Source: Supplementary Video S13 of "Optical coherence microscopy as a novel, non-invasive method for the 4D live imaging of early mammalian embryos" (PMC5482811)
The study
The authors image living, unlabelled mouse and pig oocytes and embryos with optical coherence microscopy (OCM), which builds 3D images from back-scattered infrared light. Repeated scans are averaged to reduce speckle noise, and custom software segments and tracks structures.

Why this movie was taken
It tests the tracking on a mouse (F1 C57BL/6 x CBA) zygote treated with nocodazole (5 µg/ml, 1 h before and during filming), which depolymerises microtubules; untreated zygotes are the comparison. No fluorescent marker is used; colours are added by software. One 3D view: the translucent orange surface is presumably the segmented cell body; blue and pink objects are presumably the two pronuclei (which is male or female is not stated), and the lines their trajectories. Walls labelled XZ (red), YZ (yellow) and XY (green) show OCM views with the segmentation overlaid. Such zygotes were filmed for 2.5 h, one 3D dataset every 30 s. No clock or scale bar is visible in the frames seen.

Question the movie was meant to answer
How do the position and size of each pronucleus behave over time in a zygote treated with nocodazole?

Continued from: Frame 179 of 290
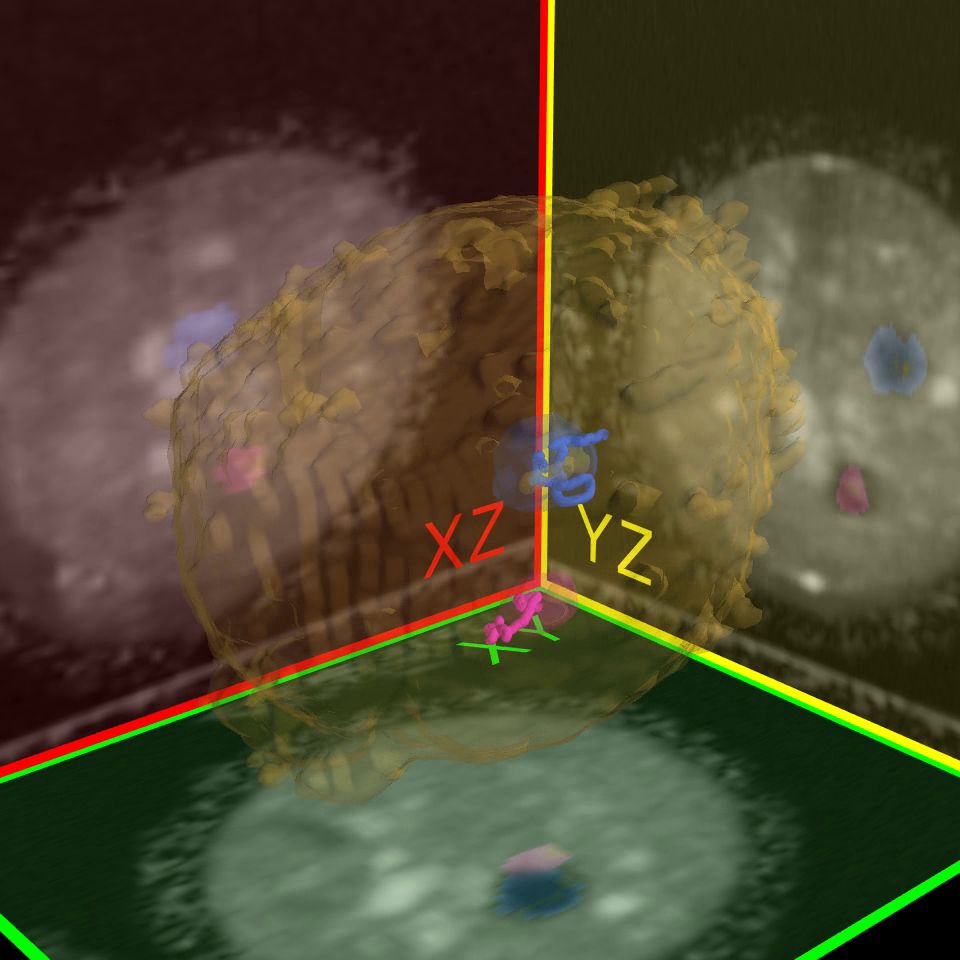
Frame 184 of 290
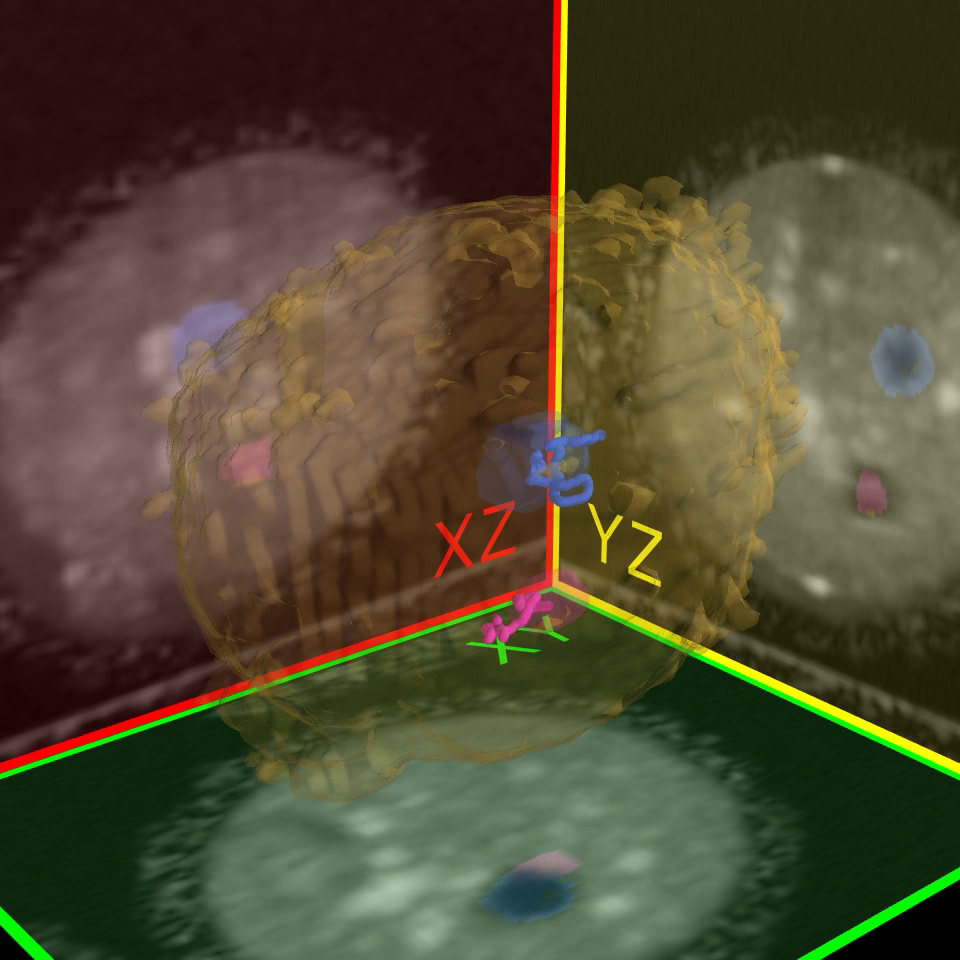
The lower pronucleus has begun a small sideways slide, while the upper one stays put. The lower pronucleus shifts by about 2 µm, 2% of the cell's width, and its track gains a short side stub. The slide carries it a little farther beneath its partner, so the sideways gap shrinks slightly, from about 9 to 8 µm, while the height gap stays at about 26 µm. One pronucleus moving while the other stays is consistent with local, probably actin-driven, cytoplasmic forces acting on each separately. The lower one's dark body also changes shape, which may account for part of the shift.

The upper pronucleus's ragged outline fills in within a few frames, far faster than nuclear import would be expected to enlarge it, and its dark body hardly changes in width, so this gain is mostly segmentation. The pale patch fades from the wall view, but the bright focus near the top of this pronucleus is still there in sections through its centre. Its disappearance is therefore a matter of the displayed plane or rendering, and the nucleolus precursor reading remains open.

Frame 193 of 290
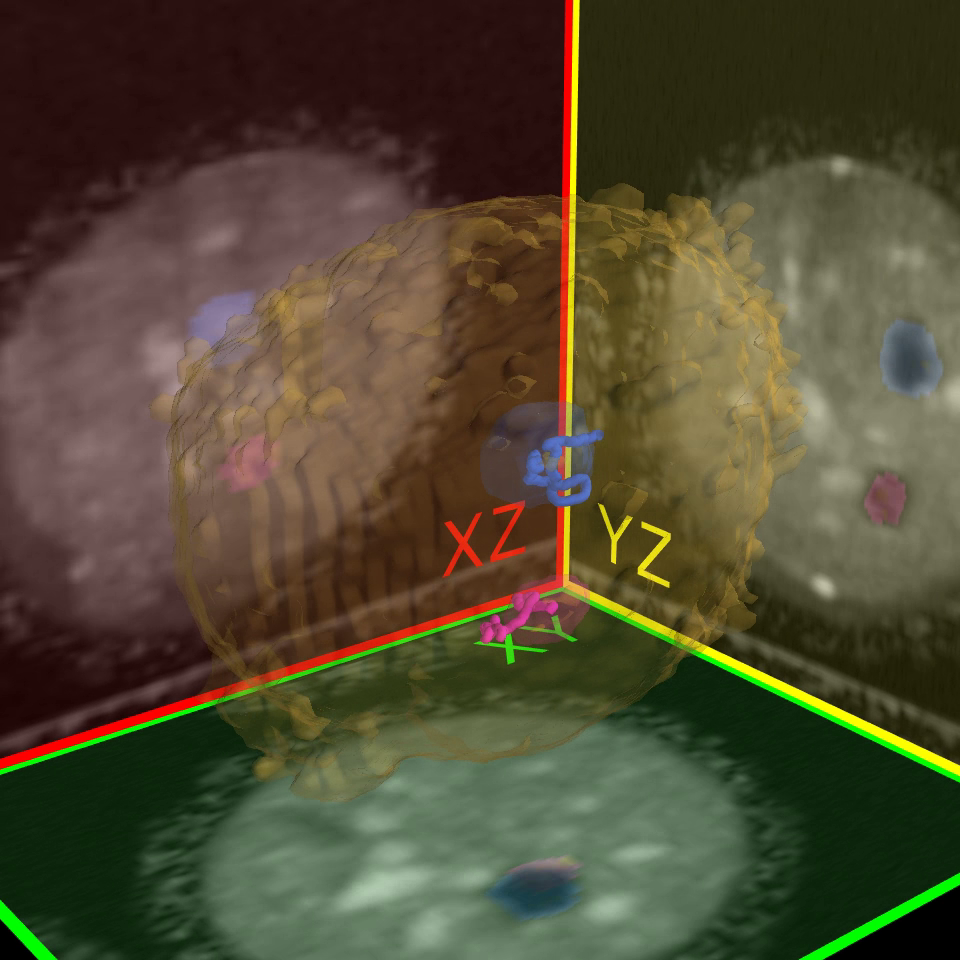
The lower pronucleus keeps sliding until it lies largely beneath its partner, but the two still do not meet. It moves another 2–3 µm in the direction of the slide I noted at frame 184, while the upper one shifts only about 1.5 µm, partly to meet it. The sideways gap therefore falls from about 8 to 5 µm and their outlines overlap more when seen from above. The height gap stays open, at about 27 µm, so this is stacking and not contact. Part of this shift appears in the rendered view as motion of the upper pronucleus because the viewpoint is turning. Local, probably actin-driven, flow acting near the lower pronucleus would explain a slide that ignores the partner's height.

The lower pronucleus also looks larger and rounder, mostly from about frame 189. At frame 184 a dark, weakly scattering rim lay outside its outline, and much of that rim is now included, so a good part of the apparent growth is the outline catching up. Its dark body itself widens modestly, from just over 9 to about 10 µm, so some real swelling by nuclear import is also likely. The upper pronucleus gains only a few tenths of a micrometre.

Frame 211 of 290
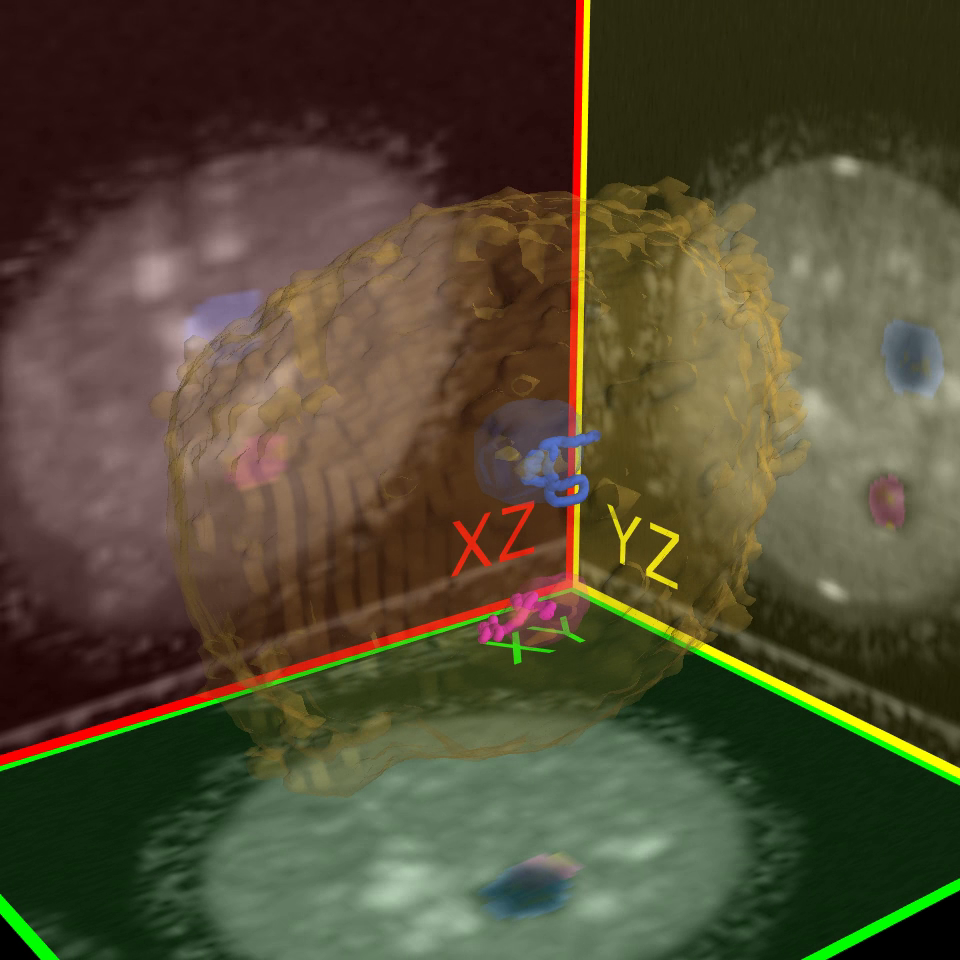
Both pronuclei nearly hold still, stacked one above the other. The upper pronucleus shifts by under 1 µm in each direction and the lower by no more, so the sideways gap stays near 5 µm and the height gap near 28 µm. The slightly smaller overlap seen from above is within outline flicker. Nine minutes without net motion fit the absence of a steady pull, since weak, probably actin-driven, jostling can average out.

Both pronuclei grow very slightly, by about half a micrometre in width, as slow nuclear import would give. From about frame 205, paler patches left out of the segmentation appear in the YZ view inside both pronuclei, most clearly in the upper one. In the upper one they correspond to the compact focus near its top, which persists in sections through its centre and keeps its place relative to the envelope. That keeps a nucleolus precursor body possible; in the lower one the mottling is faint enough to be uneven scatter.

Around them, bright clumps brighten or newly appear in the XZ and XY views, suggesting that organelle-rich cytoplasm still rearranges in nocodazole, unless the section moved.

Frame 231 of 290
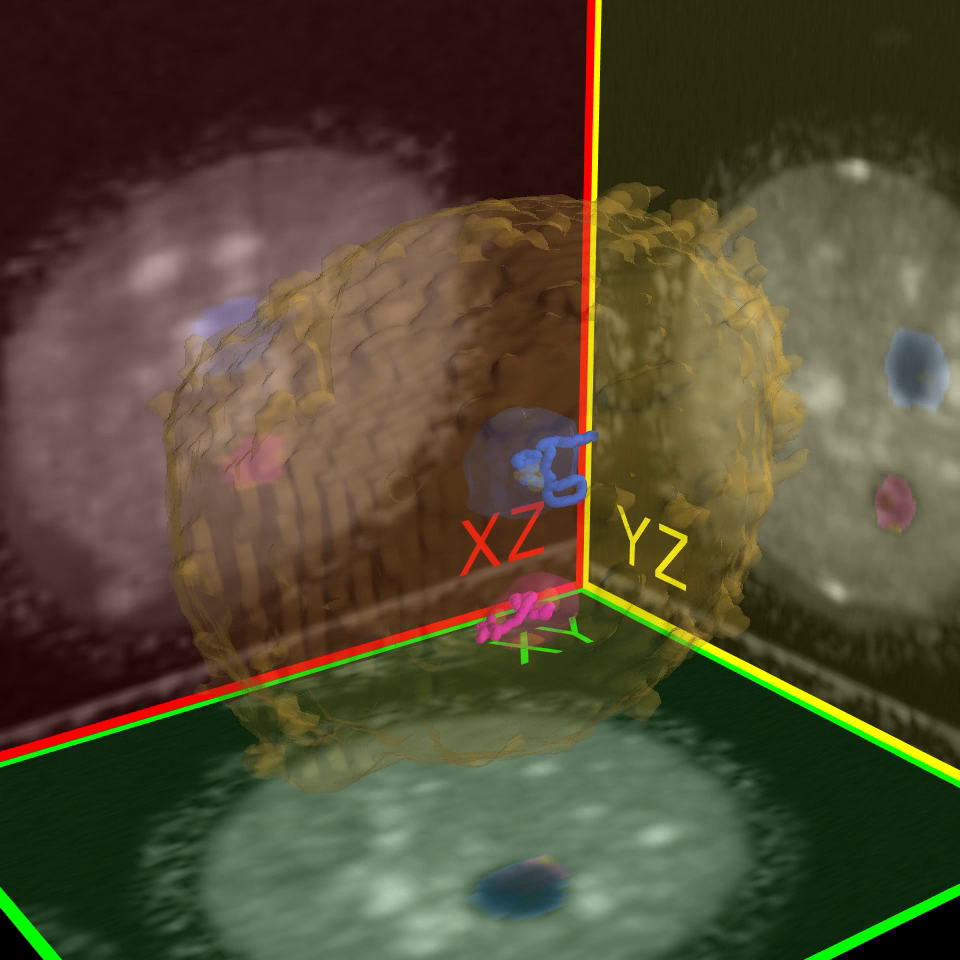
The upper pronucleus is sinking slowly again, while the lower one holds its level. In the YZ view both its upper and lower edges move down, the lower edge further, so outline growth alone cannot explain the shift. The step is only about 2 µm, 3% of the cell's height, and narrows the height gap by under a tenth, to about 26 µm. The upper pronucleus also makes a small sideways excursion near frame 220 and returns. Seen from above, the two overlap more, but they remain clearly apart in height and have not met. This again reverses an earlier movement, as expected of weak, probably actin-driven, agitation without steady microtubule hauling.

The upper pronucleus widens by about 5%, to roughly 15.5 µm, compatible with continued nuclear import; its outline gains more than that because it also fills in. The lower one, about 11 µm, gains still less. The paler patches in the wall view largely fill in, yet the bright focus near the top of the upper pronucleus persists in sections through its centre, so the nucleolus precursor reading is not weakened. Large scattering clumps break up or regroup, notably in the XY view, so the cytoplasm probably remains mobile unless the sections have shifted.

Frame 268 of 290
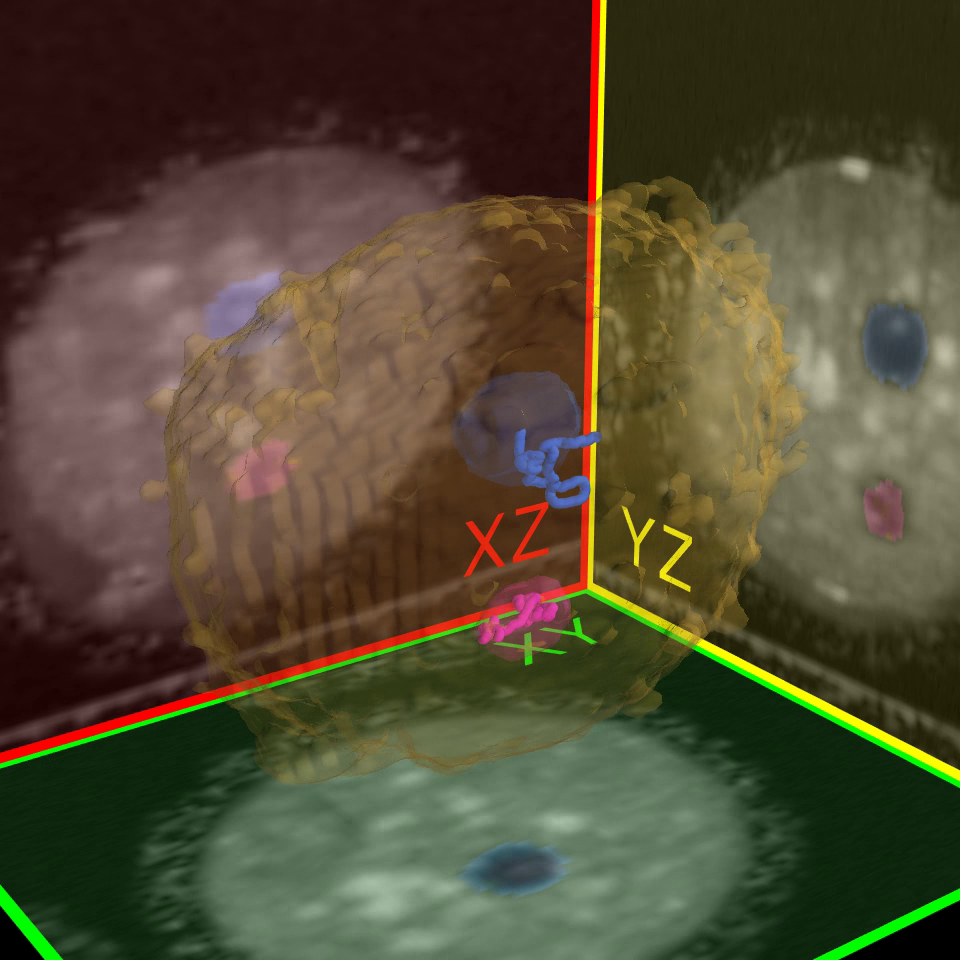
The upper pronucleus reverses its recent sinking and climbs away from its partner while sliding sideways. Both pronuclei first drift a few micrometres the same way, toward the cell's middle, with the level of the upper one unchanged. The climb begins after about frame 243 and continues steadily to frame 268, covering roughly 5 µm, or 6% of the cell's height. Its upper and lower edges rise together in the YZ view with little change in size, so growth cannot explain the shift. The lower pronucleus sinks by about 1.5 µm, and the height gap widens by about a quarter, to roughly 32 µm. In the XY view the upper body slides to where its partner showed and now probably hides it: they are stacked, not joined.

A sustained move in the wrong direction again speaks against partner capture and fits local, probably actin-driven, cytoplasmic flow; nearby clumps also rearrange.

Neither pronucleus clearly grows. A pale spot lies inside the upper outline near its top, surrounded by dark nucleoplasm. A focus in the same place has been visible in sections through this pronucleus since about frame 160, so it is probably the same feature now included in the outline. That makes a segmentation gap unlikely and keeps the nucleolus precursor body reading, although a reflection from the envelope could look similar.

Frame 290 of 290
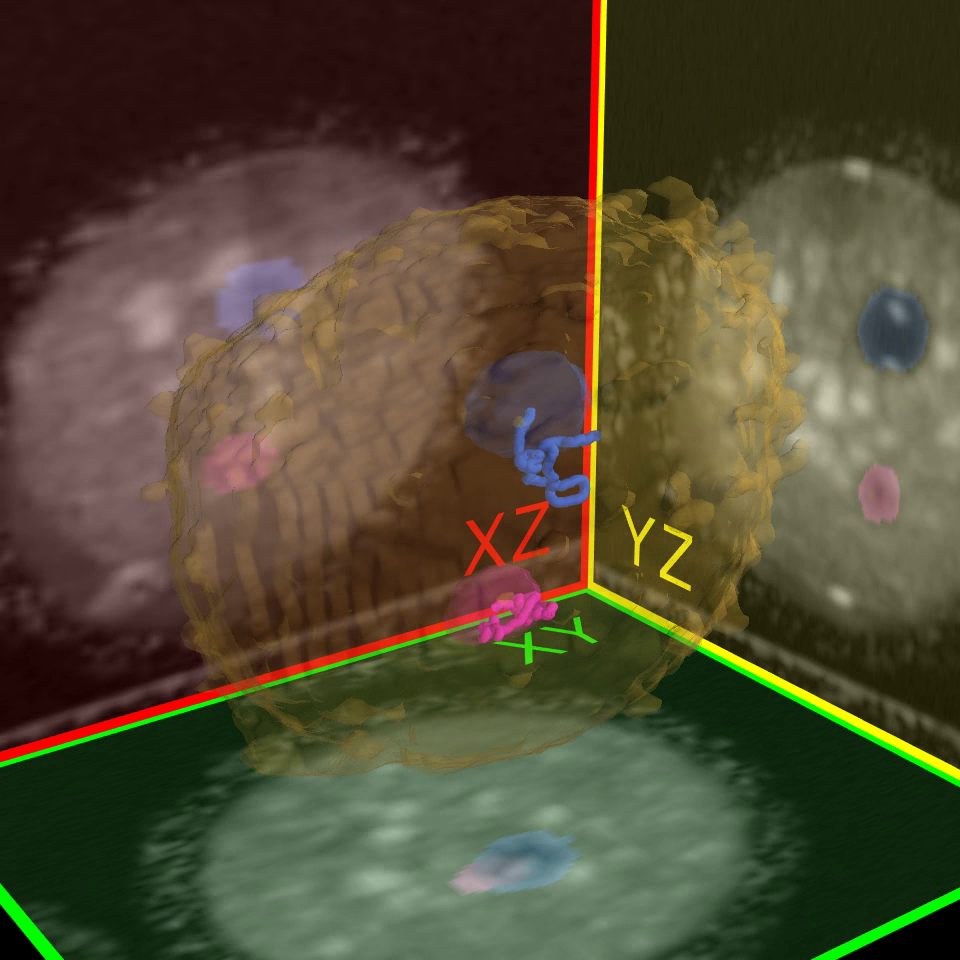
Both pronuclei rise together while sliding apart sideways, so the movie ends with them still unpaired. In the YZ view each climbs by about 3 µm, or 3–4% of the cell's height, while the cell edge barely moves, so the height gap stays at about 32 µm, nearly two fifths of the cell's height. The climb is gradual. The lower pronucleus starts to shift sideways from about frame 270, and after frame 283 it clearly reappears from beneath its partner in the XY view, supporting the stacking I inferred at frame 268. Shared rise suggests moving cytoplasm, probably actin-driven, carrying both; the sideways slide suggests local differences in that flow. Bright clumps also regroup between them.

The pale spot brightens inside the upper pronucleus, keeps its place near the top and travels with it, with a weaker spot opposite it near the bottom edge. A single large nucleolus precursor body reflecting from its two faces would give such a pair, but so might the envelope. That pronucleus rounds slightly, without clear growth.

Over the whole movie, both pronuclei enlarge and the upper one ends nearer the cell's centre than it began, but neither approaches the other lastingly. That is consistent with nuclear growth continuing while sustained, microtubule-based hauling is lost. In the authors' untreated zygote the pronuclei close steadily, from about 60 to 20 µm apart, over the same number of frames.

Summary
A mouse zygote must enlarge its two pronuclei and bring them together before the first division. In other work, local actin launches the male pronucleus from the cortex and a dynein-dependent microtubule network then carries both inward, slowed but not abolished by nocodazole (PMC7864974); nuclear import drives swelling. Here nocodazole should have removed the microtubules, though they cannot be seen. Times assume 30 s per frame; sizes come from scaled sections of this zygote in a companion movie, which ends at frame 248.

For 13 min the pronuclei mostly jittered, about 35 µm apart. The upper one then drifted inward and sank (13–55 min), and the lower one slid sideways and rose slightly (50–60 min), narrowing their distance to about 22 µm. The approach stalled by 68 min while both drifted the same way. The upper pronucleus climbed away, mostly by 80 min. At about 90–97 min the lower one slid beneath it. The upper one then wavered, climbed again from about 121 min and ended at 145 min almost directly above its partner, still unpaired. Scattering clumps kept regrouping, so the cytoplasm probably remained mobile. Actin is my preferred explanation for the forces, but residual microtubules are not excluded.

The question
Position: the upper pronucleus moved from about 31 to 17 µm from the cell's centre in the first 70 min, then wandered without further centring, whereas the lower one stayed at about 20–26 µm. The sideways gap seen from above shrank from about 14 µm to 3–5 µm (frames 15, 248), but the height gap fell from 32 to 20 µm by frame 121, reopened to 27 µm by frame 174 and ended near 32 µm, almost two fifths of the cell's height (frame 290). The pronuclei never met. In the authors' untreated zygote the distance fell steadily from about 60 to 20 µm over the same span, so what is missing here is lasting approach, not all movement.

Size: both grew throughout. In sections the upper one's dark body widened from about 5.5 µm (frame 26) to 11 (frame 100), 14 (frame 174) and 15.5 µm (frame 248), and the lower one's from about 3.5 to 7, 9.5 and 11 µm; the smallest values are blurred. The untreated pronuclei end at about 16 and 13 µm, so growth does not obviously need microtubules. Early jumps and excluded dark rims distort the segmented outlines. With one zygote of each kind, possibly at different stages, the drug's effect is suggested and not proved.

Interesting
The pronuclei end unequal, the upper clearly larger. In the untreated zygote the pronucleus labelled male is the larger, so the upper one here may be paternal. Yet the companion movie labels the upper one female and the lower one male, so either the maternal pronucleus is larger in this zygote or the labels were exchanged. The inequality is sure, parentage open. Labelling paternal chromatin or H3K9me2 after filming would test it.

Several bright foci appear inside the upper pronucleus at about frames 132–155 and are replaced by frame 160 by one near its top and one near its bottom. The top one persists, seen in sections to frame 248 and in the wall views from 268 to 290, and travels with the pronucleus. Small nucleolus precursor bodies fusing into one, as happens in normal zygotes (PMC6101414), would explain this if each reflects from its upper and lower face; envelope reflections or speckle are alternatives. Confidence in the foci is good, in their identity low to moderate. Nucleophosmin or NPM2 imaging of the same zygote would decide.

The pronuclei sometimes drift together (frames 121–137, 160–174, 268–290) while clumps regroup. This could mean that cytoplasmic flow carries both, as actin/myosin-Vb flows are proposed to do (PMC4725770), or that the cell contents rotate. Confidence in shared motion is good, in its cause low. Flow mapping from the raw volumes, with latrunculin or cytochalasin added to nocodazole and tubulin staining for survivors, would separate these.

